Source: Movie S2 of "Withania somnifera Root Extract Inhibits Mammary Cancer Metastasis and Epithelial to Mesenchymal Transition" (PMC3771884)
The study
The authors test a root extract standardised to its component Withaferin A (sWRE) on motility, invasion and epithelial-to-mesenchymal transition (EMT) in breast cell lines, and on tumours in mice.

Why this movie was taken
It is the treated condition of a 3D spheroid invasion assay. Spheroids of MCF10A human mammary epithelial cells, formed over 3-5 days on agarose, were embedded in Matrigel and given TGF-beta, used in the study to induce EMT, plus 100 nM sWRE. A companion movie, Movie S1, shows TGF-beta without the extract. Single panel, greyscale; it looks like transmitted light, and no fluorescent marker is stated. The paper names a spinning disk microscope with a 20X objective. One image every 20 min; the printed clock runs from 00:00:00 to 23:20:00 (h:min:s). No scale bar. The movie was identified from caption and file order; no label in the frames gives the treatment.

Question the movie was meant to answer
What do the spheroid and the cells at its edge do in the surrounding Matrigel over about a day with TGF-beta and sWRE?

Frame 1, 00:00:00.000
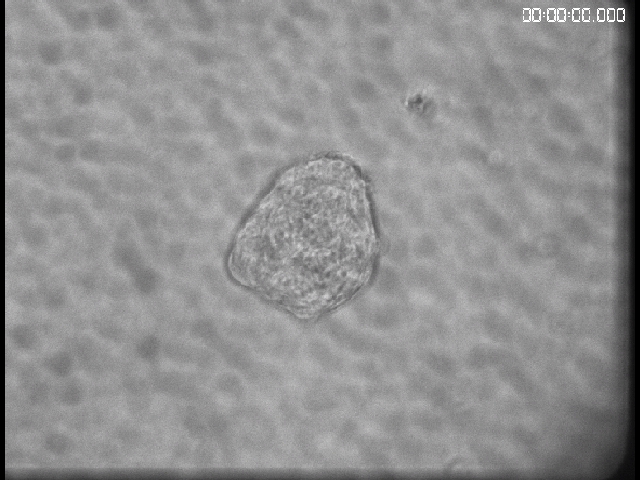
The spheroid is a compact, cohesive cluster of MCF10A mammary epithelial cells, and at the start none of them has visibly entered the gel. On non-adhesive agarose such cells have only each other to hold, and in epithelia generally E-cadherin junctions tied to cortical actin pull them into a tight mass. Here the border is continuous and smooth, with no spikes or strands, and the cells are packed too closely to tell apart in transmitted light. The rounded-polygonal outline with blunt corners probably reflects uneven aggregation or how the cluster settled in the gel.

The surrounding Matrigel, rich in laminin and collagen IV, now gives the outer cells a matrix to grip through integrins. In other work, TGF-beta signals through Smads to repress E-cadherin and raise vimentin, N-cadherin and matrix proteases over hours to days, so that edge cells can loosen, extend protrusions and crawl out. Withaferin A is reported to bind vimentin and disrupt its filaments, among other targets, so the extract could blunt this programme at several steps.

The test is whether the edge stays sealed or sends cells outward. This movie alone cannot separate blocked invasion from slow invasion or toxicity; that needs the companion movie and viability data.

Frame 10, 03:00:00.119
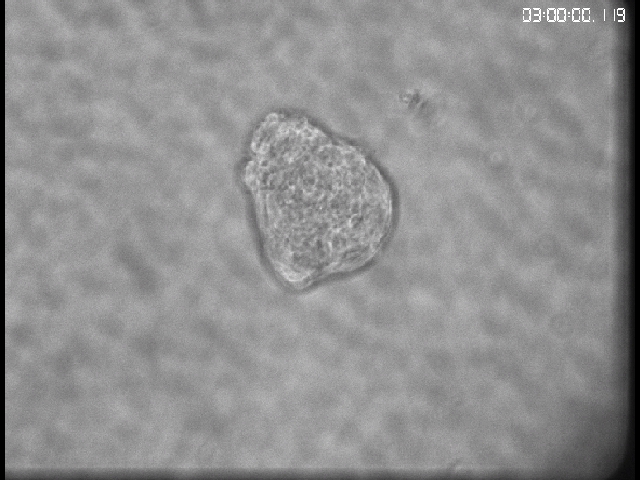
The spheroid turns and travels as one cohesive body, and no cell has visibly left it. Its lower corner and a lobe at its upper edge both swing the same way, by very roughly 60 degrees in under three hours, and the mass begins to swing back a little by 3:00. Meanwhile it shifts by about a quarter of its width. A nearby particle barely moves, so this is not stage drift. In other work, MCF10A acini in Matrigel rotate when outer cells crawl coordinately on the matrix while junctions hold them together. Here, passive rolling in a soft or still-settling gel is equally possible; either way, the spheroid is not firmly anchored.

The lobe of rounded cells appears by 40 minutes, then broadens into the body by 2:40. That is early for TGF-beta-driven EMT, and the cells are blunt and still attached, without invasive strands. The lobe was probably loosely packed cells rolled into view, or cells bulging out and being drawn back in.

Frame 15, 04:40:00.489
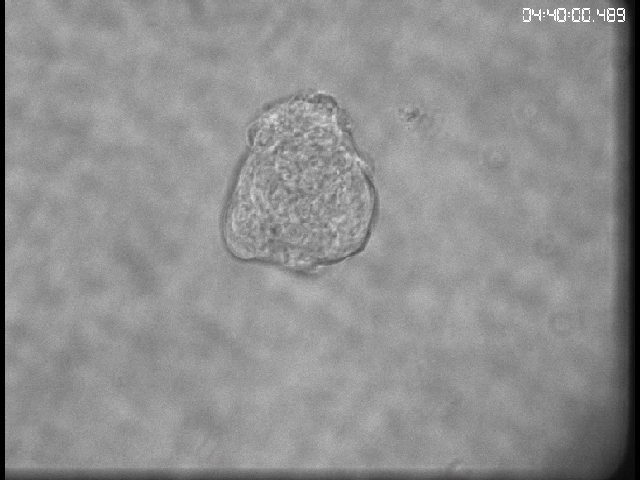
The spheroid reverses its spin, slows to a stop and begins to change shape, while its cells still hold together. The corner that had reached the underside swings back toward the side it came from. The body turns back by roughly 15 degrees in the first 20 minutes and about 15 more by 4:40, undoing about half of the first turn. A reversal argues against steady one-way settling, although a shifting gel could still rock the spheroid. In salivary cell clusters, integrin-dependent rotation runs in either sense even within one gel (PMC6843075). The stop could mean stronger integrin grip or a firmer gel. The particle beside it also circles the same way by a few degrees, so adjacent gel is probably being dragged or strained.

As rotation slows, indentations deepen on both sides of the upper lobe, setting it off like a cap on a neck. A rounded bulge persists at one shoulder from about 4:00, and a low bump appears on the underside. These are blunt and continuous with the mass, so cells may be rearranging or loosening locally, perhaps with uneven cortical tension; tilting of an irregular spheroid could expose the same contours. No strand or separated cell appears, and this is still early for a full EMT response.

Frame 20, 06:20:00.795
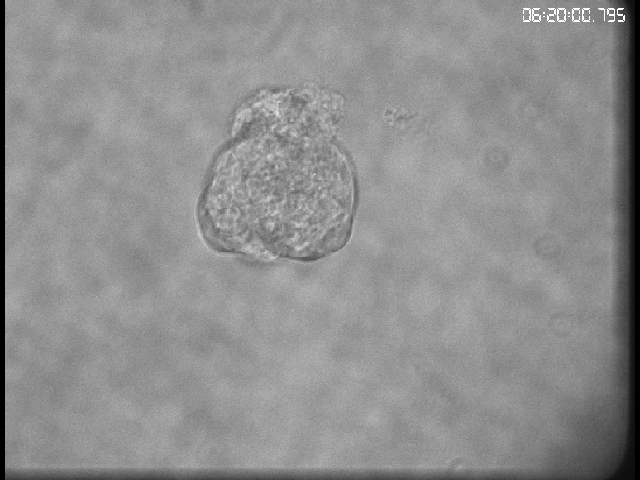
The spheroid is sorting into two parts: a rounder, tight-edged body and a looser cap of cells. From 5:20 a crease deepens between them, and by 5:40 the cap has a ragged, granular border, while the body keeps a smooth rim along most of its edge. The shoulder bulge no longer stands alone and appears to have joined the cap.

A smooth rim fits cells held together by junctions and cortical tension. The cap cells have probably lost some of that cohesion, or never compacted fully. The contrast in texture makes tilting alone a weaker explanation for the neck. Early TGF-beta loosening is possible, but so are stressed or dying cells being squeezed out, and transmitted light cannot tell these apart. The cap stays attached and sends no strand into the gel.

Rotation has nearly stopped. The spheroid still creeps sideways, and the nearby particle moves the same way by roughly half as much while more distant specks stay almost still, so the local gel is probably being pulled or is flowing with it.

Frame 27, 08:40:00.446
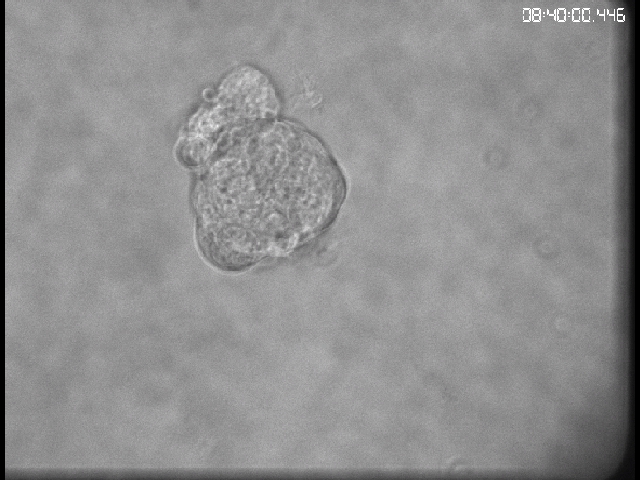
The looser cap recompacts in part, and the spheroid starts turning again, now in its original direction. By 6:40 the ragged far end of the cap begins rounding into a smooth dome, which suggests that its cells still adhere and carry cortical tension; this weakens wholesale death or loss of junctions there. The rest of the cap stays granular: a small sphere appears at its margin from 7:20, and by 8:00 a larger round body bulges at its other end. These could be loosened, dividing or dying cells, blebs, or a fluid-filled vesicle. Both remain attached, and no invasive strand forms.

The near-stop was a pause between turns of opposite sense, because body and cap swing together by about 35 degrees, mostly after 7:00. The nearby particle circles the same way and draws closer while distant specks stay still. The spheroid is probably dragging adjacent soft gel or fluid, through cell traction or passive rolling, so firm anchorage now looks less likely. Faint material beneath the underside is too blurred to call an escaping cell.

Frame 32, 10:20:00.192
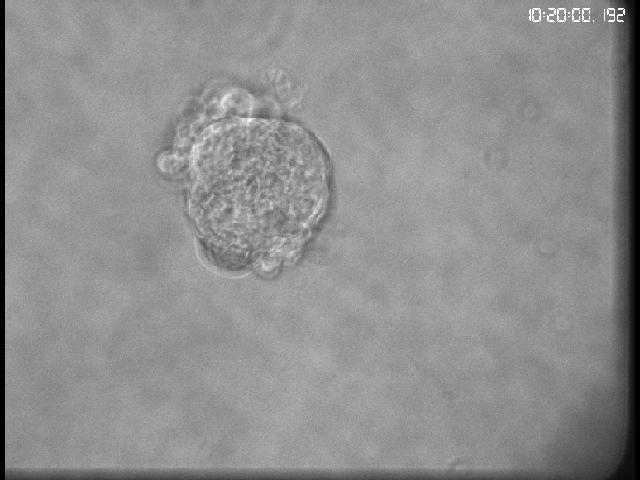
The spheroid's main body rounds up while its loose cells become a fringe of separate round bodies. Little changes until 9:20. By 10:20 the blunt corner on the body's flank has smoothed into an arc, and a crisp rim crosses in front of a lower, blurrier cap. The cap has probably rolled partly behind the body, so its apparent shrinkage need not mean cell loss, and tilt may account for some of the rounding.

Tilt alone explains less well how the cap's smooth dome resolves into distinct beads, so the recompaction I inferred earlier was short-lived or partly a matter of viewing angle. The round body at the cap's end now juts outward, and a second knobbly cluster emerges on the underside from 10:00, where granular material already lay. Loosening is therefore no longer confined to the cap.

Weakened adhesion from TGF-beta, extract toxicity or extrusion of dying cells could each produce this. Rounded, attached cells without elongated protrusions look more like shedding than invasion, though none has clearly detached.

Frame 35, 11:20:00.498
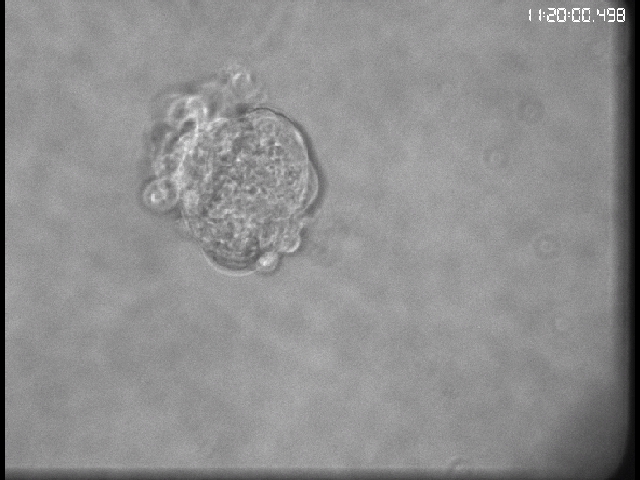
The spheroid keeps rolling as a unit while its loose outer cells become more distinctly rounded. Body and cap swing the same way by roughly 10-20 degrees over the hour. The upper part shifts sideways while the underside stays almost in place, so the spheroid may be pivoting on a local attachment or simply rolling against firmer gel there. A second contour opens along the smooth flank and the cap's crisp boundary blurs, which fits rolling out of the focal plane as well as local reshaping of the body.

The round body at the cap's end gains a clear outline and a refractile interior, and the underside cluster resolves into two beads. These cells are probably poorly attached, though focus may sharpen them; rounding could precede death, division or shedding.

The granular, cell-sized particle nearby is carried along and now nearly touches the cap, supporting local dragging. It could be a cell or debris, but its approach argues against it leaving the spheroid now. No invasive strand appears.

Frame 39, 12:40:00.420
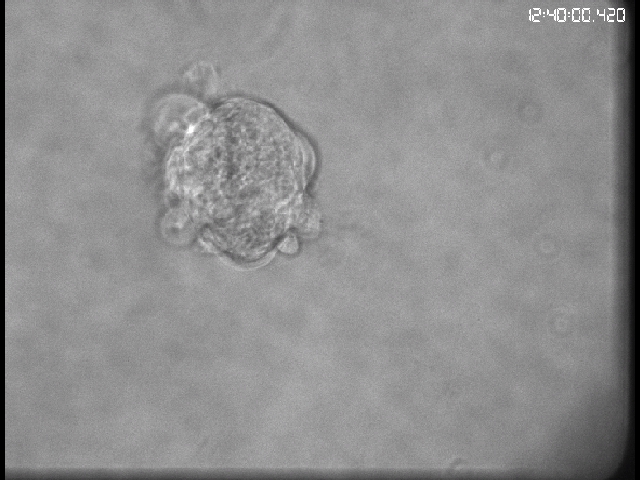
The spheroid keeps turning as one body while parts of its surface swell into clear, rounded protrusions. Cap, underside beads and nearby particle swing together by roughly 20 degrees, mostly before 12:20. Because the underside now moves with the rest, the pivoting attachment I suggested earlier looks less likely.

By 12:00 the cap's ragged upper cells give way to a smooth, translucent dome, about a third of the body's width and broader than the neighbouring beads. It persists to 12:40, so it is not a brief bleb; it could be a fluid-filled vesicle, a swollen dying cell, or several cells blurred together out of focus. Clear crescents along the flank and underside could be similar swelling, or thin edges of cells seen beyond the granular mass.

The round body at the cap's end turns paler and less refractile, through focus change or swelling. Injury by the extract is possible but untested here. The fringe stays attached, and no invasive strand is clear; a faint streak beyond the underside is too blurred to assign to a cell.

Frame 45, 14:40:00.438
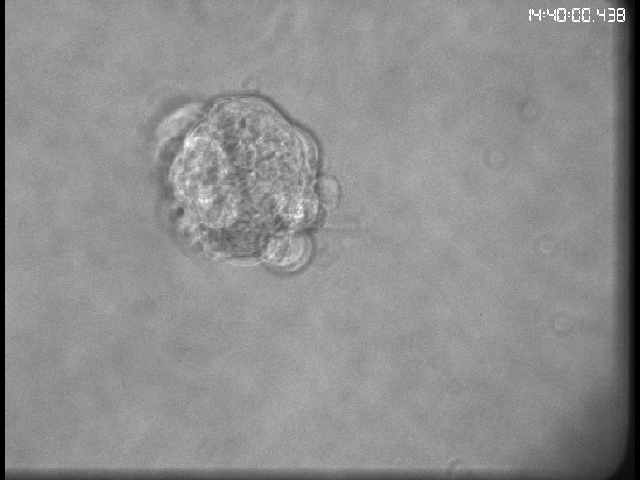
The spheroid rolls in three dimensions as one cohesive mass, carrying its loose outer cells around with it. Beads on the underside climb the flank by roughly 15-20 degrees, more than the 10 or so that the body turns in the image plane. The round body at the cap's far end moves inward across the body and, by 14:40, an oval cluster overlaps it. Until 14:20 the main outline barely shifts, so these are probably changes of view, although surface cells sliding over the core could contribute. In the last 20 minutes the turn stops, and the whole mass slides toward its beaded flank by nearly a tenth of its width.

The translucent dome resolves into rounded, cell-sized bodies around 13:20 before slipping out of focus, so the single vesicle I considered now looks less likely than several overlapping cells. A refractile pair grows prominent on the underside from 13:40; it may have rolled into view, swollen or divided.

The nearby particle swings the same way but moves outward and blurs, probably leaving the focal plane. Thin straight streaks beyond the flank sharpen at 14:20, but they stay put as the beads pass. They could be strained matrix, a thin protrusion or an image artefact; no cell body advances along them.

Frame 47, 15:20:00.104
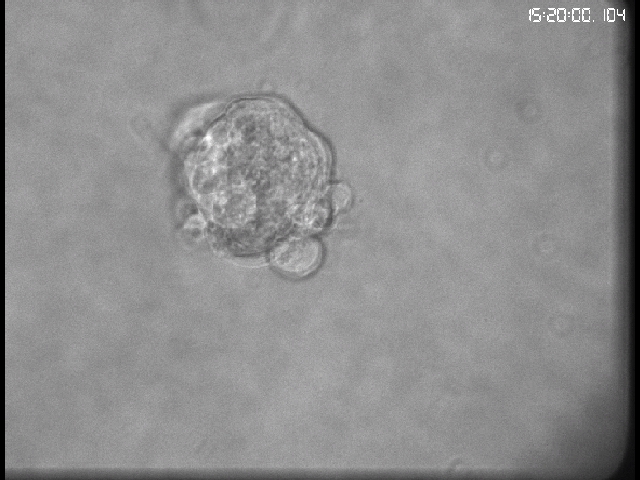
The spheroid now slides more than it spins, still as one cohesive mass. It moves by about a tenth of its width while the distant specks stay still, and the flank bead and the underside body keep nearly the same places around it. A faint ring beside the upper edge travels too, so nearby gel or fluid is probably still being carried along.

The refractile underside pair resolves into one larger, sharply bounded, rounded body with granules near its base. This makes division less likely than I suggested; overlapping cells turning into view, fusion of blebs, or swelling of one cell fit better. Small round bodies also become distinct at the opposite lower margin, probably as they enter focus.

The slide runs toward the straight streaks, which stay in place and shorten as the flank advances over them. A protrusion or fibre gripping the gel could pull the mass this way, but the movie does not show force, and passive drift fits too. Beyond the blurred cap, a faint oval with a thin tail toward the spheroid appears by 15:20. It could be a protrusion, a loosened cell, debris or a strained matrix fibre, and is too blurred to count as invasion.

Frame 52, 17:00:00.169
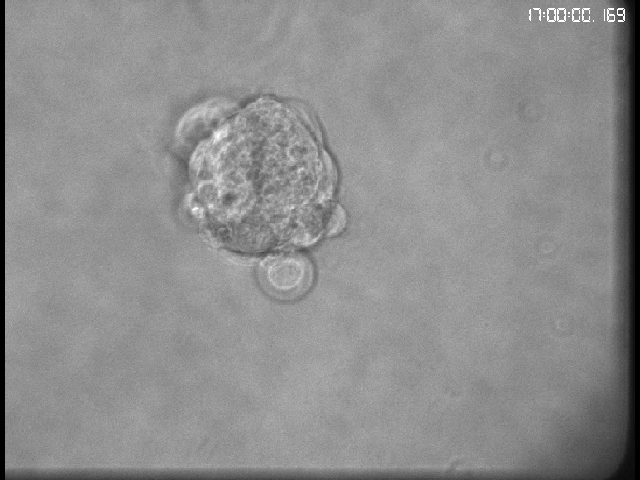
The spheroid seems to be holding one rounded cell or swollen body by a shrinking contact, which looks more like shedding than invasion. The large underside body changes from an oval partly overlapping the mass to a near-sphere beside it by 16:20, its centre shifting outward by roughly a tenth of the spheroid's width. It still touches at 17:00. Rounding without protrusions suggests weak adhesion to both neighbours and matrix, as in an extruded, dying or mitotic cell or a large bleb. Its concentric rings could be clear cytoplasm around condensed contents, or defocus, and rolling could expose part of the gap.

The whole mass now turns slowly backward, against its long earlier roll: flank bead, underside body and opposite beads circle together by roughly 10-15 degrees. A second reversal again fits a weakly anchored spheroid rather than cells crawling persistently one way. A ring with a dark centre sharpens within the body from about 16:00; it may be a vacuole, an engulfed cell or an overlying one.

The faint tailed oval beyond the cap fades by 16:40 without advancing, giving no support for invasion.

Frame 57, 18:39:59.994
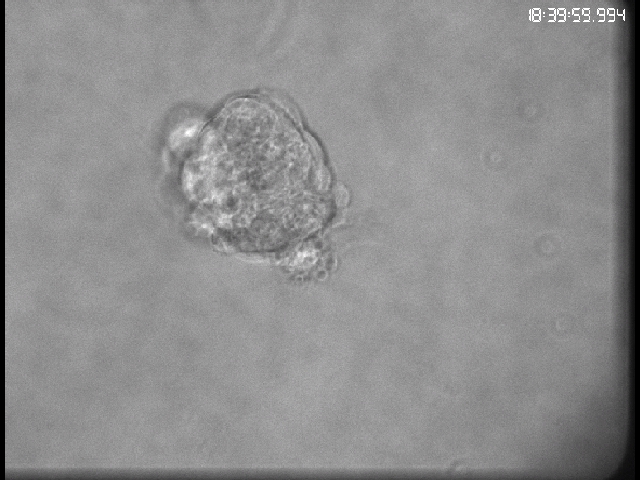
The rounded body on the underside most likely dies by apoptosis. Its smooth edge turns scalloped by 17:20, and by 17:40 it has broken into a cluster of small beads around a granular, refractile core, which persists to 18:40. In other cells, caspases cleave and activate ROCK1, and actomyosin contraction then drives this kind of blebbing (PMC8087448). Division should give two daughters and a simple bleb would retract, so both now look unlikely. The shedding I inferred is better read as a dying cell being pushed to the edge, though the fragments stay in contact.

Poor attachment (anoikis), TGF-beta or the extract could each be the trigger; one death cannot show which, and most of the spheroid stays cohesive.

The mass swings forward again, by nearly 20 degrees, as flank bead, fragments and cap circle together, so it is rocking rather than turning steadily. The cap and neighbouring flank become brighter and blurrier, probably by tilting out of focus. A faint domed patch appears beyond the lower flank from 17:40 and becomes short, straight ribs by 18:40. It could be a thin, out-of-focus protrusion or strained matrix, and no cell body moves along it.

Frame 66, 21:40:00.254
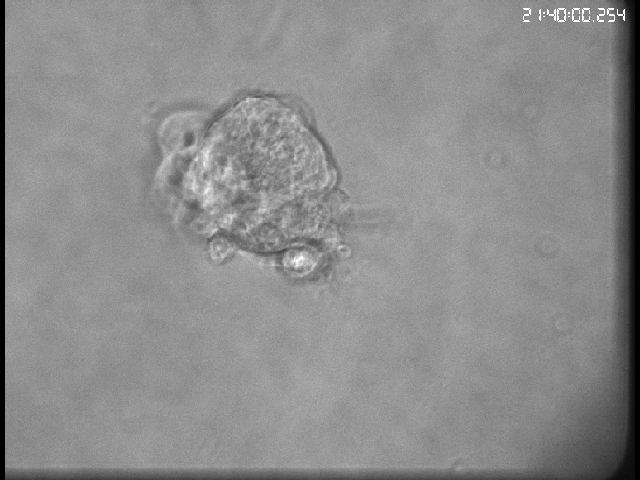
The dying cell on the underside shrinks toward a compact refractile core, while other edge cells round up and the spheroid almost stops turning. Most of its beads are no longer distinct by 19:20, so they were probably blebs still joined to the cell rather than separate fragments, as I described them. One small vesicle lies beside the core and stays nearby, and faint granular material appears beyond it, which fits apoptosis.

A round body emerges at the opposite lower margin around 20:00 and is sharply bounded by 21:40. In the cap, ring-like contours give way to a translucent sphere with a dark granule at its base. It could be a swollen dying cell, a large bleb or a vesicle, although focus has changed. The lower flank also becomes lumpier, while the upper body keeps its smooth rim, so loosening remains regional.

The straight ribs beside the flank lengthen outward, from about a sixth to about a third of the body's width, mostly by 20:40, and then hold. This is the best candidate so far for a thin protrusion gripping the gel, and its growth as rotation stalls would fit new anchorage. Matrix strained by the spheroid, or a structure drifting into focus, could look the same. No cell body leaves the mass along it, so invasion is still not shown.

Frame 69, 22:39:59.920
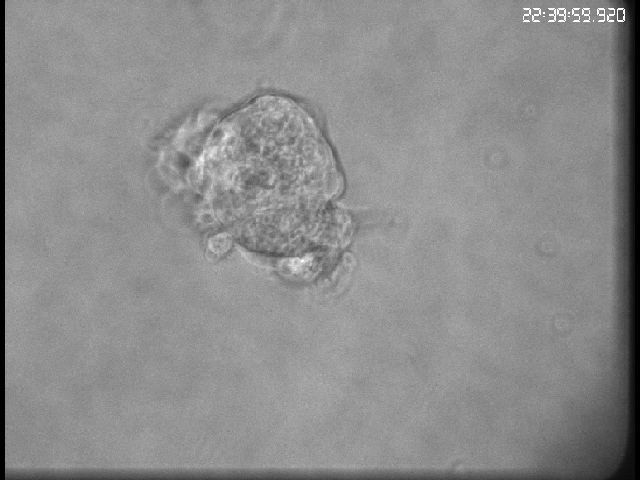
The spheroid stays cohesive, while loose cells along its lower flank seem to draw into a lobe. It holds nearly still until 22:20, then swings back by roughly 5-10 degrees and slides slightly toward that flank. Two rounded bodies stand out there at 22:00. By 22:20 they share a smoother outer border, with a sharp notch separating them from the upper body. Re-adhesion and cortical tension could pull such cells together, though a slight tilt bringing the lobe into focus could look similar. The ribbed streaks project from this lobe and now end at a faint arc, like the edge of a thin, out-of-focus sheet. They neither lengthen further nor carry a cell body outward, so a flat protrusion is possible but not clear invasion.

The dying underside cell loses its round outline, and its bright core becomes a flatter granular patch against the body. Beside it, faint material resolves by 22:40 into thin-walled, elongated vesicles, fitting late apoptotic breakdown with leaking or swelling membranes.

The cap's translucent sphere persists at 22:00, then gives way to ragged, blurred contours by 22:40. It may have collapsed or rolled out of focus. The bead at the opposite lower margin remains attached and rounded, so loosening there has not progressed to visible detachment.

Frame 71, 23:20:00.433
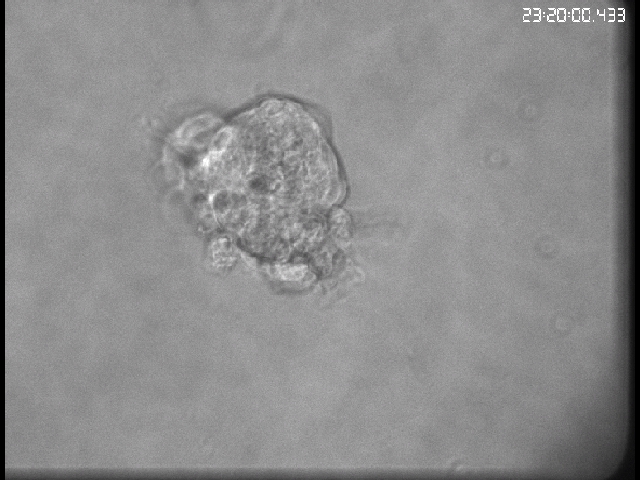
The spheroid ends the movie still cohesive, but its loose margin keeps breaking down. The bead at the opposite lower margin, rounded at 22:40, grows a small vesicle by 23:00 and is a larger, granular cluster by 23:20. This resembles the earlier breakup on the underside, so it is probably a second dying cell, though cells turning into view could contribute. The first one's refractile remnant and thin-walled vesicles stay beside the body.

On the lower flank the lobe separates again into rounded bodies, so the re-adhesion I suggested was brief or a focus effect. The ribbed, arc-ended patch beyond it persists without advancing. Curved contours return in the cap, making collapse of its sphere less certain. Dark-centred rings sharpen within the body; they could be vacuoles or engulfed or dying cells.

Over 23 hours no cell body leaves the mass, and the upper rim stays smooth; one possible thin protrusion remains. In the TGF-beta-only companion, elongated cells leave the rim within about six hours. The contrast fits suppressed invasion, but these are two different spheroids, and the marginal death leaves toxicity open; viability and EMT markers would be needed to tell these apart.

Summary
MCF10A cells hold the spheroid together, probably through E-cadherin junctions and cortical actin. In other work, TGF-beta weakens such junctions and drives EMT over hours to days, while withaferin A reorganises vimentin, among other targets. The spheroid starts as a smooth, compact mass (0:00). It turns as one body by roughly 60 degrees (to 2:40), swings back about half as far (to about 5:00) and pauses. It then rolls forward by nearly 100 degrees (about 6:20 to 14:20), rocks back and forth by 10-20 degrees, and nearly stops after about 18:40, apart from a small back-swing near the end. From 5:20 it sorts into a tight-edged body and a looser cap. By 10:20 loose cells form round beads at the cap and underside. One underside body rounds up by 16:20, breaks into blebs around a refractile core by 17:40, and shrinks, most likely by apoptosis. A second marginal bead turns into a granular cluster by 23:20, probably another death. From 18:40 to about 21:00 a faint ribbed patch lengthens beyond the lower flank, possibly a thin protrusion. The main body stays cohesive throughout. Rolling and focus changes make some surface events uncertain.

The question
The spheroid stays cohesive, rocks and moves, and loosens regionally at its margin; edge cells round, bleb and in places probably die, and no cell body clearly enters the Matrigel. The smooth edge at 0:00, the beads at 12:40, the blebbing cluster at 18:40 and the ragged lower margin at 23:20 show this. In the TGF-beta-only companion, elongated cells emerge by about 3:40, one lies free by 6:00, the footprint more than doubles by 8:00, and cells later fill most of the field. That contrast fits blocked invasion. It is one spheroid per condition, and the companion started already studded with refractile beads, so the two were not matched. The ribbed patch is unresolved, and cells outside the focal plane could be missed. Blocked EMT, slowed motility and toxicity remain open: replicates, an untreated control, viability and EMT markers are needed.

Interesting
1. The spheroid rotates as a unit and repeatedly reverses, with a nearby particle often following. The companion spheroid turns only about 10 degrees in its first seven hours while cells spread from it, so rotation here probably reflects weak anchorage. Active crawling is only possible; settling gel or passive rolling could do it. Embedded beads and 3D imaging would map gel flow and traction, and integrin or myosin inhibition would test whether cells drive it.

2. Loosening is regional, and one ribbed patch grows outward by about a sixth of the body's width as rotation stalls. I am moderately confident of the loosening, and unsure whether the patch is a protrusion, strained matrix or a focus effect. Poor initial compaction, local EMT or injury could explain the loosening. Focus stacks with membrane, E-cadherin and vimentin reporters, with and without TGF-beta and extract, would separate these.

3. Marginal cells round, bleb and fragment while most of the mass holds together. Apoptosis is likely for the first cell and less certain for the second. It could reflect anoikis, TGF-beta or extract toxicity, and might lower apparent invasion by removing edge cells. In fibroblasts, 2 micromolar withaferin A kills most cells in 24 hours, whereas 0.5-1 micromolar leaves them viable that long (PMC3376126); this does not settle the extract's effect here. Caspase and membrane-integrity dyes across all treatments, with caspase inhibition, would test this.

